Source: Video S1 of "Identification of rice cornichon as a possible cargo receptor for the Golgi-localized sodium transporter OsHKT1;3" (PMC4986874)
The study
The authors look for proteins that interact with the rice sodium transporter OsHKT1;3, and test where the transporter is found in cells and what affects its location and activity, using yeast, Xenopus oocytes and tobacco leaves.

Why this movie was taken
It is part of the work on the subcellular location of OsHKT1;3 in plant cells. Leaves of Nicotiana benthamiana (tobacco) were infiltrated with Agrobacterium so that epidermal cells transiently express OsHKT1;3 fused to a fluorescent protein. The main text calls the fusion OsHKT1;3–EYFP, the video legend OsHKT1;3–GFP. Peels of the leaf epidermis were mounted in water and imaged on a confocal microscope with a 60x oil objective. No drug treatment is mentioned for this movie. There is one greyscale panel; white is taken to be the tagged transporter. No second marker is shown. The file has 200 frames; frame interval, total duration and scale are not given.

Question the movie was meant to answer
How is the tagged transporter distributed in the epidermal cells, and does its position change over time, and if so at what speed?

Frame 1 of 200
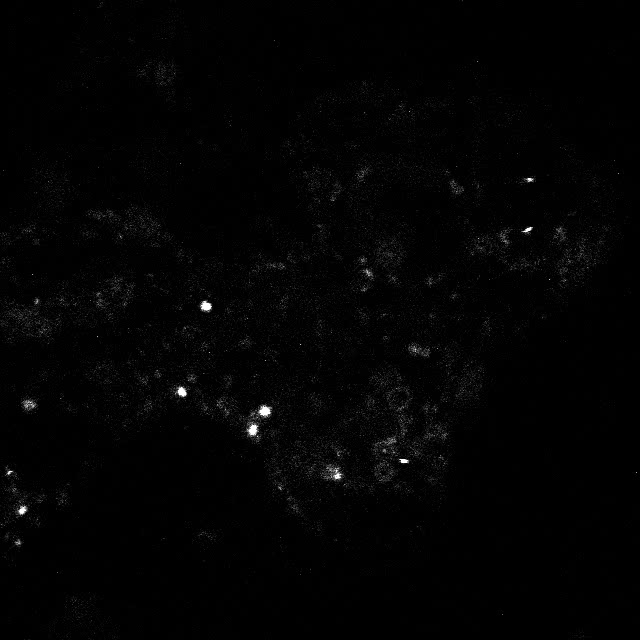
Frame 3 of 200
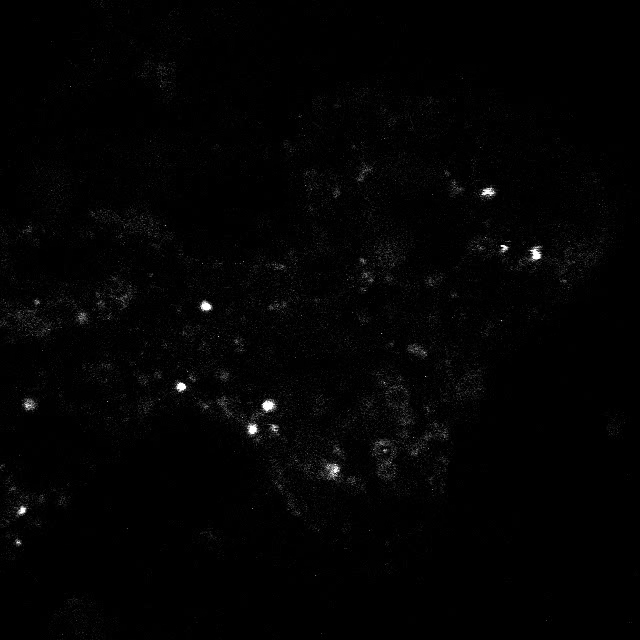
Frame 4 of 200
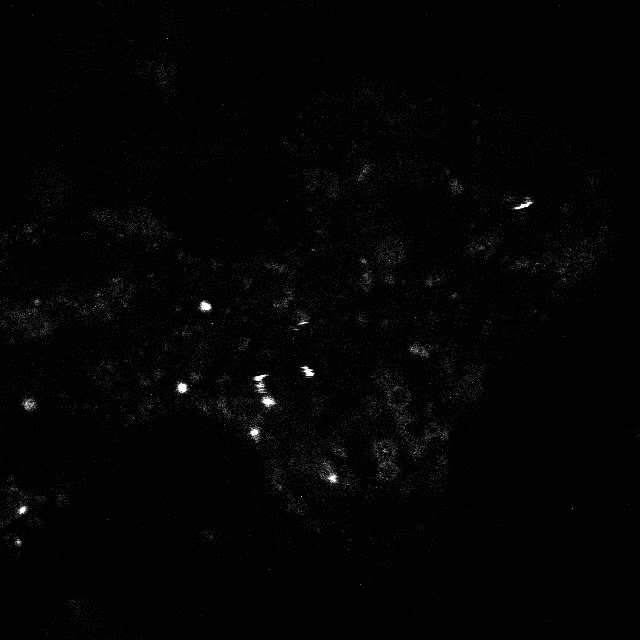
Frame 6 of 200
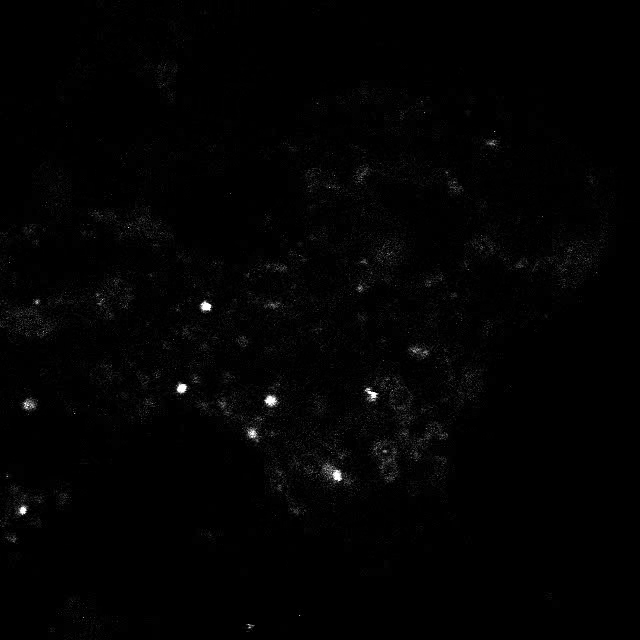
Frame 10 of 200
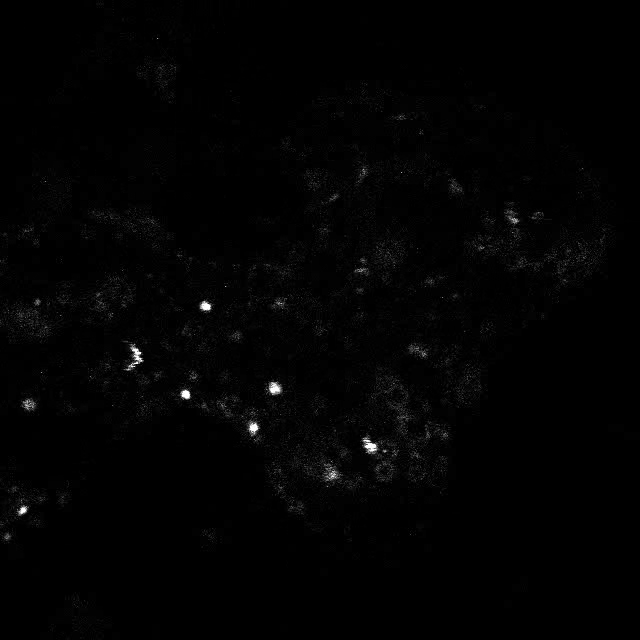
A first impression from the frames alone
A creeping transporter body changes depth as it is captured, then locks for the rest of the movie. Seen: in frame 1 both members of the pair are compact and sharp. The upper one then creeps jerkily away from its partner. By about frames 29-40 it is a broad dim disc, and from then on it barely moves sideways. Its partner and the fixed body stay sharp over the same early frames, so a whole-sample focus shift does not explain the early blur. Late in the movie the upper body becomes compact again while the lower one fades. Inference: the upper body moved to a different depth and was anchored there, so wandering and arrest may belong to different cortical layers, for example actin-rich cytoplasm versus an ER or plasma-membrane contact. Established: plant Golgi stacks can be physically attached to the ER. The link between depth change and arrest is new to this movie and rests on one body.

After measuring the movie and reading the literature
Wandering transporter body leaves focus, then stops moving
In one film of a tobacco leaf cell, one glowing body carrying a rice sodium transporter wandered sideways while sliding out of focus and then stayed put; its later sharpening was slow focus drift of the whole recording, and a second body that stopped did not blur.

Not run, and needed to settle this: a z-stack, axial calibration, and ER, actin or plasma-membrane markers. Depth below is inferred from spot width, for one body in one movie; anchoring is untested.

In this tobacco epidermal cell most bright bodies, Golgi-like by the authors' co-localisation, either rush past or sit still. One does both. The first reader said it creeps from a partner, blurs as it changes depth, locks, and later sharpens.

The description holds. The body covers about 185 px of jerky path by frame 34, then steps only about 0.6 px per frame for the rest of the film. Over frames 1-40 its width rises 2.0 px; none of four reference bodies changes comparably (-0.4 to +0.3 px). Its bleach-corrected brightness falls with width at nearly the same rate during wandering as after arrest, and as in a static body where only focus changes (slopes -3.1, -2.9, and -3.0 to -3.4). An axial move is the best reading. The match is not perfect: brightness at equal width is 15% lower after arrest, and turning of the stack is not excluded.

The late sharpening is focus drift. Width then falls in parallel with that of a body that never moved (r = 0.98, slow trend only), other bodies fade, and dim rings become sharp spots. The body did not return.

The link between depth and arrest fails most tests. The change points are close (frames 30 and 34), but the broadening is better described as a gradual ramp from frame 1 to 39. Width also follows position during the wander, so the body may simply have followed a sloping sheet of cytoplasm (p = 0.03, weak). A search for bodies that come to rest and stay found two; only this one blurs, the other goes from dim to sharp. Three rigid bodies come into best focus at different times, and two jittering bodies share the early-focus range with one of them. A dedicated anchoring layer is therefore not supported.

The source paper reports moving and stationary puncta and a mean speed. Its Fig. S3b is frame 1 of this movie with this very body circled as track 1. I found no mention of its arrest, depth change or focus drift. The nearest paper I opened, on N. benthamiana organelles, already describes runs, pauses and organelles that may dip out of focus. What remains new is one width record across one arrest, plus a caution: two-dimensional speeds from this recording can be affected by axial motion and focus drift.

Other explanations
1. Whole-sample focus shift as main cause of the early blur (about 3%; a minor contribution is likely): 4 of 4 references fail to follow. For the late change it wins.
2. Swelling, flattening or turning without depth change (about 10%): integrated signal halves, and slopes match defocus of W. Turning during the wander cannot be excluded without z data.
3. Body follows a sloping sheet, so depth comes with lateral travel (about 40% within the best explanation): width correlates with y (rho -0.78; detrended Pearson -0.36, circular-shift p = 0.03, the smallest this test can give).
4. Depth change and arrest merely coincide (about 50%): one event, and N does not repeat it.
5. Bleaching or saturation (about 2%): F bleaches without broadening; clipping was modelled.
6. Another body replaces U at arrest (about 3%): frames 20-38 show one continuous body, but no label proves identity.

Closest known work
Nearest opened: PMC13680970 (search-term passages). Same: N. benthamiana epidermis, organelles switching between runs and wiggling pauses, and the remark that boosted mitochondria may have 'dipped out of focus'. Different: no width-based depth record of a body before and after arrest in what I read. What is left as new: one such record for one OsHKT1;3 body.
PMC4986874 (source, opened): same movie and body; moving and stationary puncta; no transition or depth.
PMC7322076 (passages): discusses the stop-and-go model of Golgi at ER exit sites and argues against it; no axial shift seen there.
PMC5853478 (passages; abstract): Golgi-ER tethering; optical tweezers per a check.
PMC59480 (Nebenfuehr 1999, stop-and-go Golgi): not available, known only as cited.

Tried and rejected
Whole-field focus for the early blur: rejected by 4 of 4 references. Late sharpening as U's own event: rejected. Blur at every arrest: rejected, 1 of 2. Abrupt depth switch at arrest: not supported, ramp from frame 1 to 39. Width predicting next step: none. Depth layer predicting rigidity: not supported. A third candidate near the top (frames 29-68) appears, fades and reappears at shifting places; identity across gaps is uncertain and it does not settle, so it was not counted. Other long tracks starting late (frames 134, 163, 163, 167) match places where static bodies come into focus and were not counted as arrests. The search could miss fast or dim arrivals. Fits for SE, C and E before focus, D after about frame 80 and L after about 170 not used. No micrometre depth: no scale, interval or axial calibration. Literature searches found no match, within open papers only.

